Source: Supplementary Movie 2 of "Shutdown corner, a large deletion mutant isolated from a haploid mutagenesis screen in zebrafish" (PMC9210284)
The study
The authors ran a small haploid mutagenesis screen in zebrafish (Danio rerio), looking at 24 hours post fertilization for embryos with abnormal optic cup shape. They recovered a mutant line named shutdown corner (sco) and examined its eye, trunk, muscle, motor neurons and blood vessels, and looked for the genetic lesion.

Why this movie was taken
It is part of the description of the mutant outside the eye. It shows a sco mutant at 3 days post fertilization in a touch test, in which the trunk or tail is touched with forceps (the dark pointed object entering from the right). A companion movie shows the same test on a wild-type sibling. Single panel, bright-field colour video on an Olympus SZX16 stereomicroscope with a UC90 camera; there is no fluorescent marker, so the colours are those of the animal and the lighting. The frame interval is not stated and no clock is printed. The scale bar reads 100 pixel; no physical scale is given.

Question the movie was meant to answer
What, if anything, does a 3-day-old sco mutant do when it is touched?

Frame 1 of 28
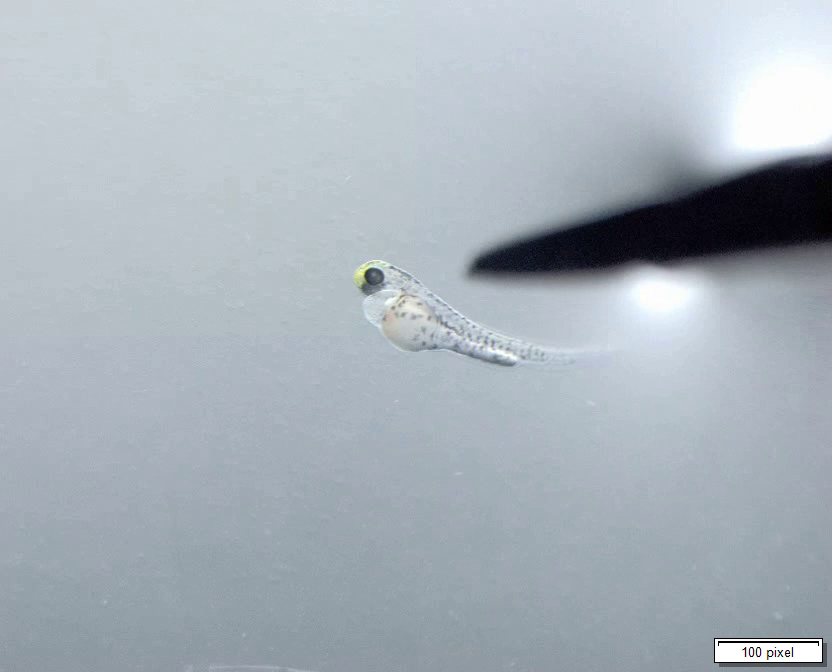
A 3-day-old zebrafish larva lies still on its flank, and its touch-escape circuit has not yet been tested because the forceps are near the trunk but show no contact. In wild-type larvae, touch on the trunk or tail excites Rohon-Beard sensory neurons in the spinal cord, with dorsal root ganglion neurons beginning to contribute at about this age. Their signal reaches spinal interneurons and hindbrain reticulospinal cells, including the Mauthner neurons. Motor neurons then release acetylcholine onto segmental muscle, calcium release drives contraction, and the trunk bends sharply within milliseconds before swimming begins. The test therefore probes the whole chain, and a failure alone would not say which link is broken.

Pigment cells have differentiated in this sco mutant, but less fully than in the wild-type sibling of the companion movie. The eye is pigmented yet smaller, about three-quarters of the sibling's diameter, and less dark. Melanophores speckle the trunk and yolk, while the yellow tint, probably xanthophore pigment, is strong only on the head and does not continue along the back as it does in the sibling. A clear swelling between head and yolk, absent in the sibling, looks like pericardial oedema, suggesting impaired heart function or fluid balance, though no heartbeat can be judged from one frame. The yolk is bulkier and the trunk curves upward toward the tail, where the sibling's is straight. Stillness and lying on the flank are uninformative now, since the sibling also rests this way before it is touched.

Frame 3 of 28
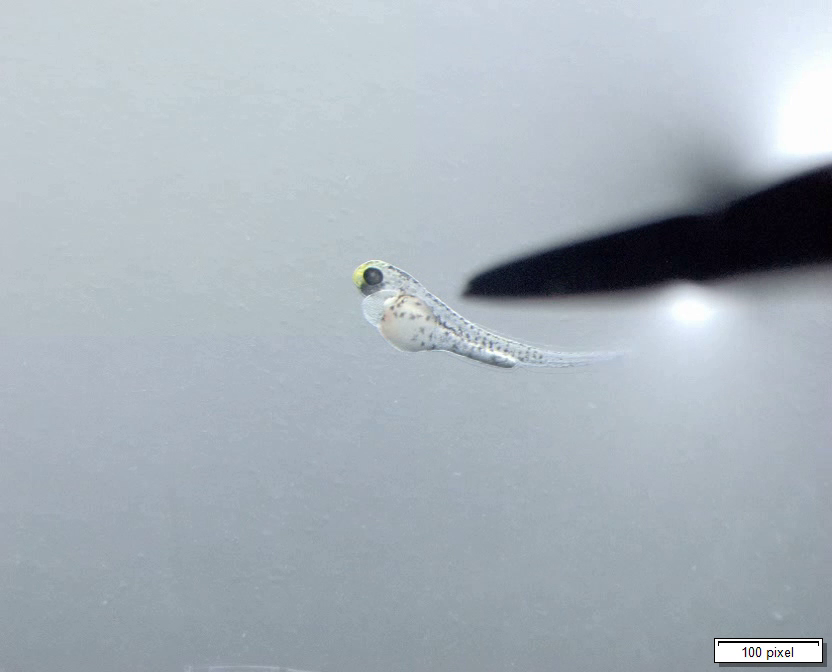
The larva makes no active movement as the forceps come down closer to its back. There is still no clear contact, so the touch circuit remains untested. The body shifts by no more than a slight drift, which water pushed by the tool could explain without any muscle contraction.

The trunk keeps the same dorsal curve throughout, which suggests a standing body shape rather than a bend caught mid-stroke. Probably the axis has set that way, through altered muscle or notochord or the drag of the swollen ventral side, but the frames cannot separate these. The tail and fin fold look clearer only because the tool's glare has moved.

In wild-type larvae of this age, lateral line hair cells can already detect water flow and vision is just beginning to drive startle. An approaching object often evokes nothing, though, so this stillness is not yet evidence of a sensory or motor defect.

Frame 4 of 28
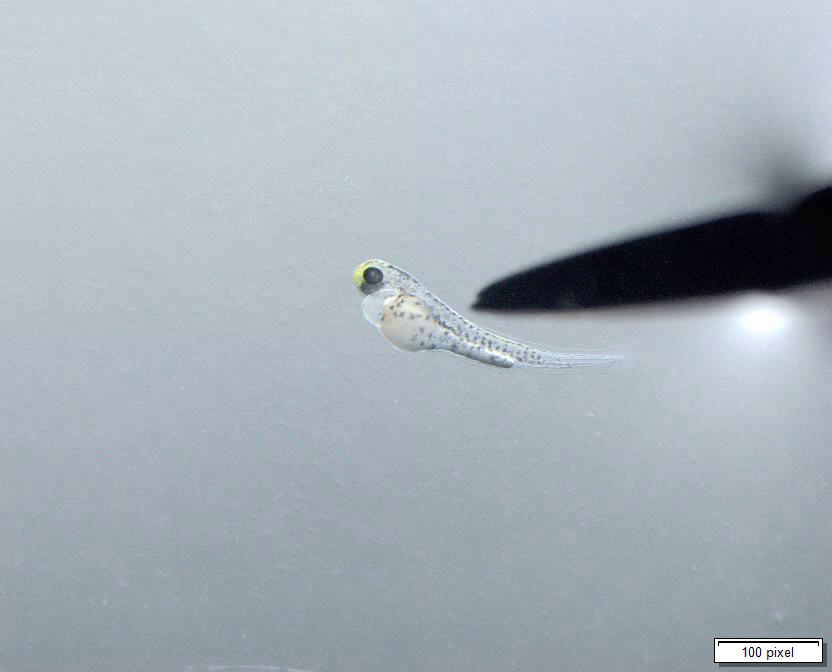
The larva remains motionless, with head, yolk and tail all in the same place and the trunk holding the same curve, although the forceps tip now lies just off its back at mid-trunk. The skin and dorsal fin fold are not visibly dented or pushed aside, so the touch-sensitive endings of the Rohon-Beard neurons in the skin have probably not yet been pressed, and this is still the resting state before the stimulus. Because the tool may be at a different depth from the body, a very light contact cannot be ruled out.

In wild-type larvae, an escape bend is over within tens of milliseconds, so a brief one could fall between frames. It would usually carry the fish to a new position or heading, however, and this larva has neither moved nor turned. That argues against a completed escape, but it says nothing yet about whether sensation, circuit or muscle is impaired.

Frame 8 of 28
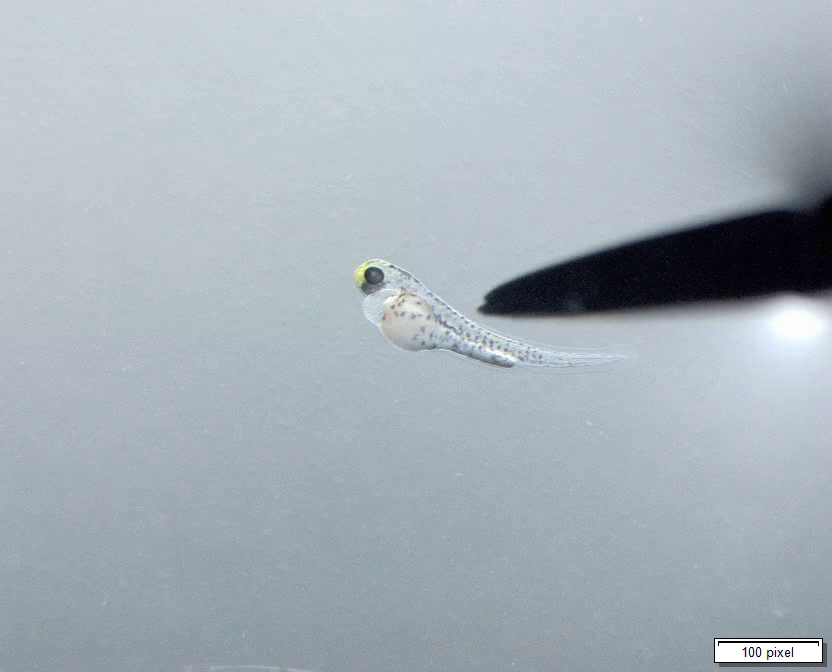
The larva still makes no active movement: its head, yolk and tail hold their positions to within a very small shift, and the trunk keeps the same curve. The forceps tip edges tailward and stays just off the back, without visibly denting the skin or fin fold, so the touch-sensitive endings have probably still not been pressed firmly. The slight displacement, well under one percent of body length, follows the tool's direction and involves no visible bending, so passive drag by the water, or at most a faint nudge, explains it better than muscle contraction.

Frames 5 and 6 nearly repeat frame 4, so this stretch holds fewer independent views than its length suggests. The curve is unchanged in the new ones, frames 7 and 8, which fits a fixed body shape, but adds only a little against sustained contraction. The larva shows no spontaneous swimming or tail flick. The wild-type sibling in the companion movie also lies still as the forceps approach, so this quiet interval cannot separate normal rest from paralysis.

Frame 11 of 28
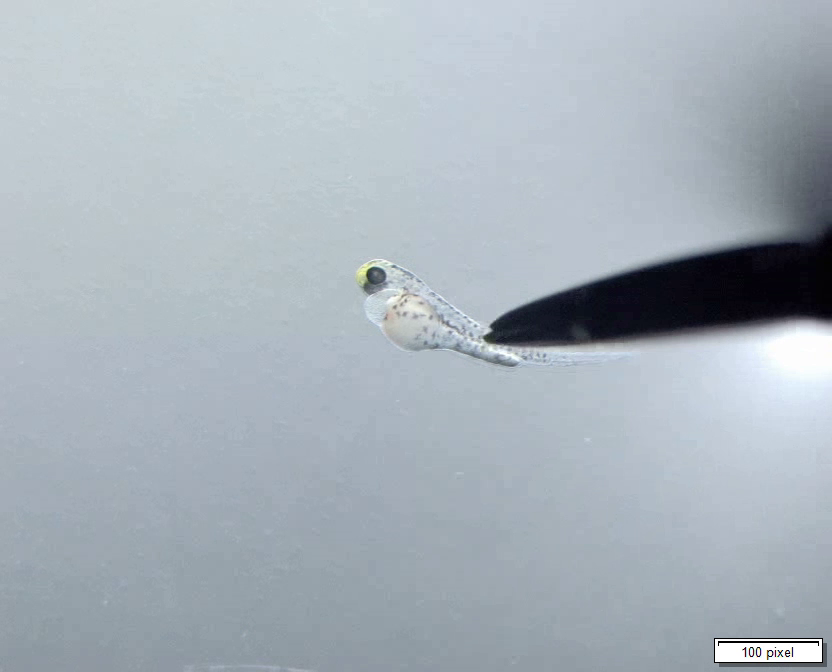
The larva may now be receiving its first touch, and it makes no escape movement. The forceps tip comes down onto the back and overlaps the trunk above the yolk extension, yet the trunk keeps its curve, the tail does not flick, and the head keeps its heading. Since frame 8 the whole body has slipped only about one percent of its length tailward without a clear bend, mostly as the tool crept along its back, which fits passive drag or a brush against the fin fold better than muscle contraction.

If the tip is pressing the skin, Rohon-Beard endings there should be stimulated; in wild-type larvae the resulting bend starts within milliseconds and usually carries the fish away. The trunk is not pushed toward the belly, however, so the tip may be resting lightly or lying above the larva at another depth. The wild-type sibling in the companion movie also lies still for several frames with the forceps overlapping its trunk before it escapes. Overlap in a single frame is therefore not yet a sign of unresponsiveness, let alone of where a fault might lie.

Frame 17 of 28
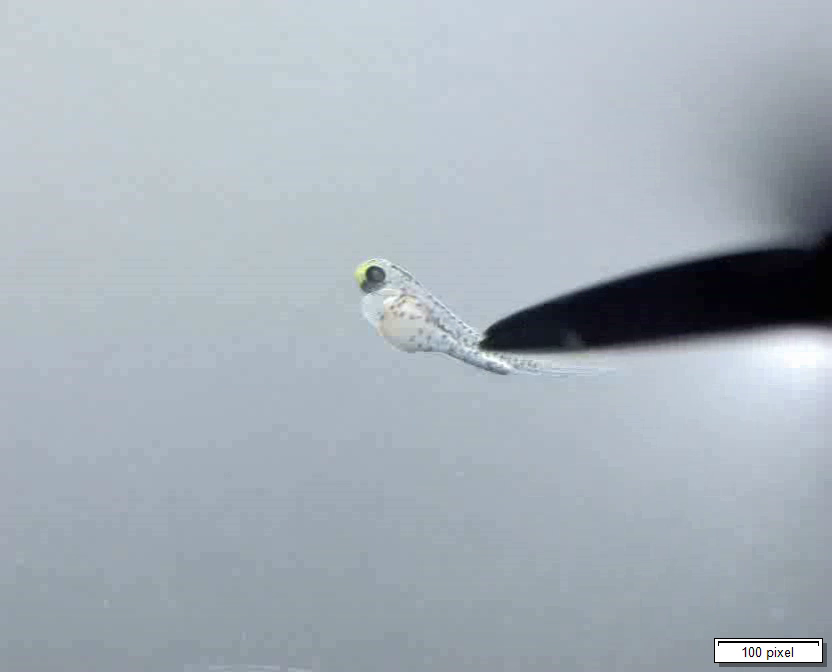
The touch is now almost certainly real, and the larva still does not respond. The forceps ease off slightly at frame 12, then push toward the belly and slightly headward, mainly between frames 13 and 14. The trunk is carried about three percent of body length while the eye hardly moves, and the head turns through about the same three degrees as the body. The larva therefore swings nearly as one stiff piece around a point near its head, then stays there in frame 17; frames 15 and 16 only repeat frame 14. A body pushed sideways by a tool behaves this way, whereas an escape bend would curl the trunk and usually turn or carry off the fish. The shared movement weakens the earlier alternative that the tip merely lay above the larva.

Pressure on this skin should excite Rohon-Beard endings, yet no bend, tail flick or swimming follows through frame 17. In the companion movie, the wild-type sibling leaves its resting place between one frame and the next while the forceps are on its trunk. A very brief or weak twitch could still fall between frames, and glare partly hides the tail. Failed sensation, circuit transmission, neuromuscular signalling and muscle contraction all remain possible, and poor general health, suggested by the oedema, could contribute.

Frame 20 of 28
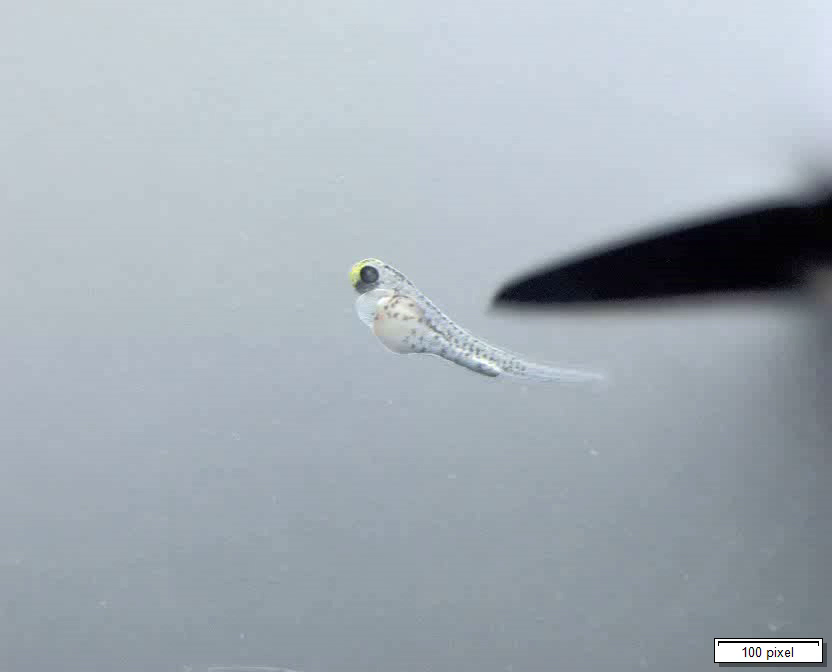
The larva stays passive as the touch ends: the forceps begin to ease back around frame 19 and are clear of the body by frame 20, but no escape bend, tail flick or swimming follows. Between these two frames the body slips headward by about two percent of its length at the eye and over three percent at the trunk, as far as the push itself had moved it. It turns a further degree or so, and the tail opens slightly, by only about one to two degrees relative to the head. Release from the tool and the water it moves can explain this without muscle work. A weak twitch hidden in this shift cannot be excluded, but it would be far smaller than an escape bend. In wild-type larvae, a touch escape usually runs on into a bout of swimming that outlasts the contact, so finding this fish still nearly in place makes it less likely that a completed escape was missed between frames.

With nothing pressing on it, the trunk keeps most of its upward curve, so the tool was not the main cause of that shape. The body does not swing back, and there is no sign of active righting. The uncovered trunk shows no obvious kink or tear, which makes gross injury by the forceps an unlikely cause of the stillness. The failing step, sensory, neural or muscular, remains unidentified.

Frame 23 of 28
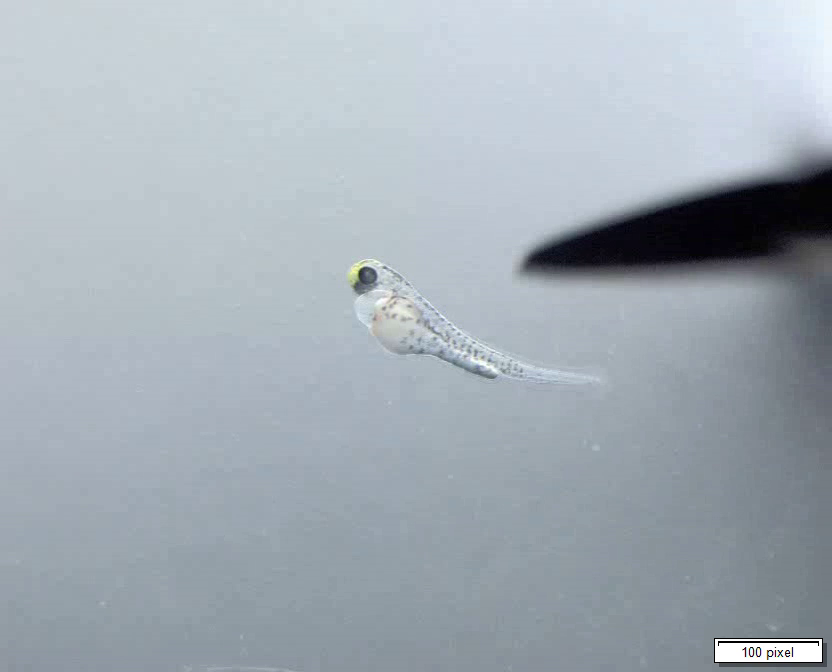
The larva gives no visible delayed response after the touch. As the forceps draw farther from its back, it keeps its place, heading and trunk curve, and the tail neither flicks nor beats. The whole body slips by less than one percent of its length, with no bend travelling along it, and water moved by the retreating tool explains this better than muscle work.

Frames 21 and 22 nearly repeat frame 20, so only frame 23 is a new view of the fish. In wild-type larvae, slower escapes that do not depend on the Mauthner cells follow the stimulus with a longer delay than the fast ones, but still promptly. With an unknown frame interval, a late movement becomes less likely here but cannot be timed or ruled out. The result fits a failure to start movement better than a late start, but one touch of uncertain force cannot show that the fish is fully paralysed. It also cannot separate lost sensation from failed motor output or muscle contraction; direct electrical stimulation of the muscle would help to do so.

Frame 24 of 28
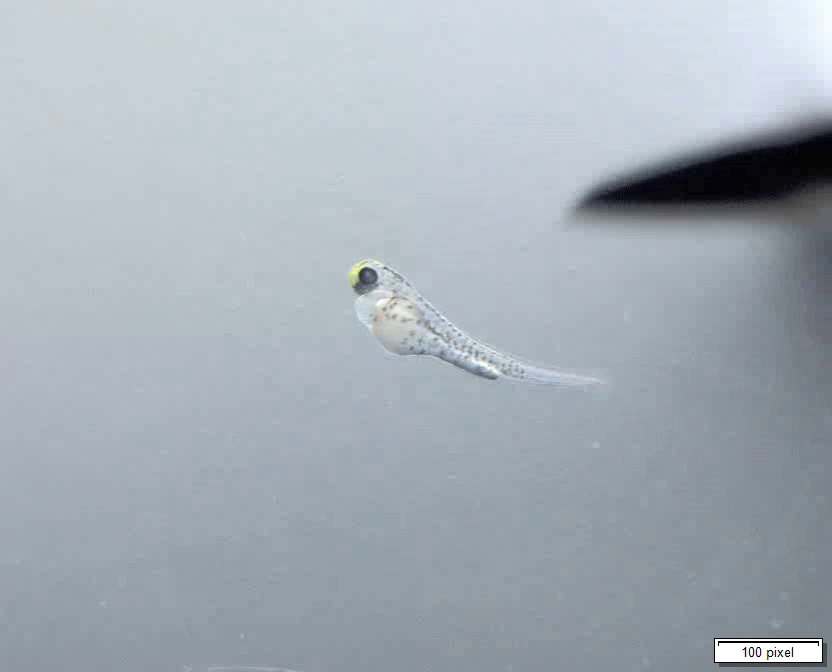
The larva remains unresponsive as the forceps retreat further: its head, yolk and trunk stay in place, the trunk keeps its curve, and no bend or tail beat appears. The tail tip is only slightly easier to trace, a difference too small to count as a flick.

The forceps travel far between these frames, yet the body shifts by well under one percent of its length, with head and tail moving together. A shift so small and unbending looks passive rather than like weak swimming, although its size alone cannot prove that. A wild-type larva would usually have swum off during the touch, so this quiet period mainly extends the absence of a late response. It adds nothing about whether sensation, neural transmission or muscle contraction fails; a second touch would be more informative.

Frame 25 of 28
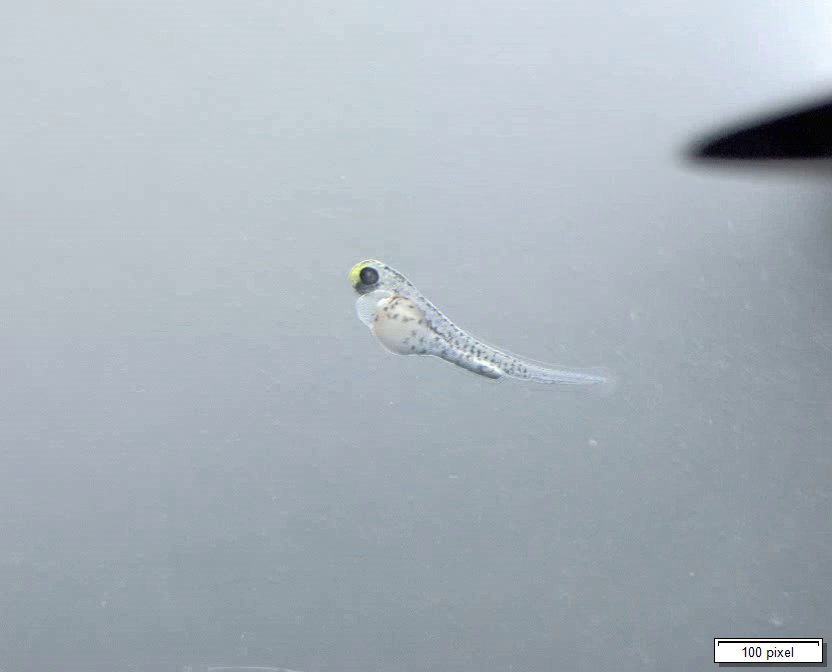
The larva still makes no active movement as the forceps pull well clear of it: the trunk keeps its upward curve, the heading is unchanged, and no tail beat appears. Head, yolk and tail all slip together by a hair in the direction of the retreating tool, so residual water movement explains the shift better than muscle contraction, which would bend the trunk or swing the tail relative to the head. The tool is already distant when this happens, so the case for passive movement rests on the absence of bending.

The fin fold around the tail looks continuous, although its sharper outline is probably image refresh, and this again argues against obvious injury from the touch. The quiet period is simply longer now, and it does not show whether sensory neurons, central circuit, neuromuscular junction or muscle is at fault.

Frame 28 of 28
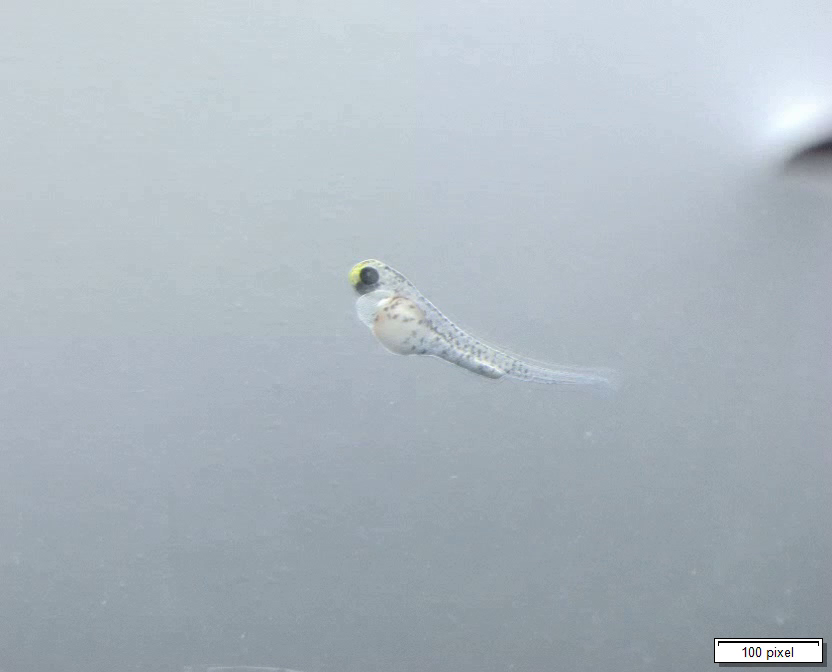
The larva ends the movie without having visibly responded to the touch. As the forceps withdraw almost out of view, its head, yolk and tail hold their positions, the trunk keeps its curve, and no bend or tail beat appears. The slightly fuller tail tip in the last frame comes with a change in haze across the whole image, so it is not a flick.

Over the whole test, the movie shows a fish displaced by the tool but never seen to make an escape bend, where the wild-type sibling in the companion movie swims out of view. That fits severe loss of touch-evoked movement, but one touch of unknown force cannot prove paralysis or locate the fault. In zebrafish unc45b mutants, failed myosin folding disables both skeletal and heart muscle, causing paralysis with pericardial oedema (PMC3492250). Mutants in another myosin chaperone, hsp90aa1.1, have the same skeletal muscle defect but a beating heart and normal circulation (PMC4668643). A shared muscle defect is therefore a possible guess here, but paralysis and oedema need not have one cause, and motor neuron, synaptic or sensory failure, or general decline, remains open. Muscle structure, motor axons and direct muscle stimulation would help separate these.

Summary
In wild-type larvae, touch excites somatosensory neurons, spinal and hindbrain circuits relay the signal, and motor neurons make trunk muscle contract, giving a fast bend and then swimming. This sco larva shows none of that output. It rests unmoving with an upward-curved trunk as the forceps approach (frames 1–10). The tip overlaps its back at frame 11, eases slightly, and pushes the trunk toward the belly mainly between frames 13 and 14. The body, head included, swings about three degrees around a point near the head and stays there through frame 18, with no visible escape bend. The forceps ease off around frame 19 and are clear by frame 20. On release the larva slips headward by two to three percent of its length and its tail opens by a degree or two. It then keeps its curve and heading, apart from very small whole-body slips, until frame 28. The displacement is best explained as passive, from tool and water. Times are in frames because the interval is unknown, and frames 5–6, 15–16 and 21–22 nearly repeat the frame before them. Pericardial swelling, a bulky yolk and a small eye accompany the immobility, so the larva is abnormal beyond its trunk.

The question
When touched, this 3-day-old mutant shows no visible active response: it is pushed, but does not make an escape bend, flick its tail or swim away. The wild-type sibling in the companion movie also lies still while the forceps approach and overlap its trunk for several frames. It then leaves its place within a single frame interval and swims out of view. The contrast is clear for these two fish. In the mutant, frames 11–18 show contact and passive displacement, and frames 20–28 show no later response. A twitch too brief or weak to appear remains possible, especially within the shift between frames 19 and 20, and touch force is unknown. The movie answers only partly whether sco larvae are paralysed, and not at all whether sensation, circuit, synapse or muscle fails.

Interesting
First, the larva has a clear swelling between head and yolk, probably pericardial oedema, which the sibling lacks. With immobility, it could mean a defect shared by heart and skeletal muscle, as in unc45b mutants (PMC3492250). It need not: hsp90aa1.1 mutants have the same skeletal muscle defect but a beating heart and normal circulation (PMC4668643). Fluid imbalance or general decline also remains possible. I am confident of the swelling but not the cause. High-speed heart imaging, blood-flow measurement and sarcomere staining in both muscles would test this.

Second, the trunk keeps most of its upward curve before, during and after contact, where the sibling is straight, so the shape is probably fixed; I am fairly sure of the persistence. The small opening of the tail on release suggests some passive give. Abnormal muscle, notochord or ventral swelling could cause the curve. Serial imaging from 24 hours, notochord and muscle staining, and paralysing wild-type siblings would help.

Third, pigment cells are present but probably not normal. Melanophores and eye melanin have formed, which argues against simple global arrest. Compared with the sibling, though, the eye is smaller and less dark, and the yellow tint, probably xanthophore pigment, is strong on the head but lacks the sibling's continuation along the back. This could mean developmental delay, poor circulation or a direct pigment-cell effect; with one fish each and possible lighting differences, confidence is moderate. Pigment-cell counts and staging against siblings would test it.

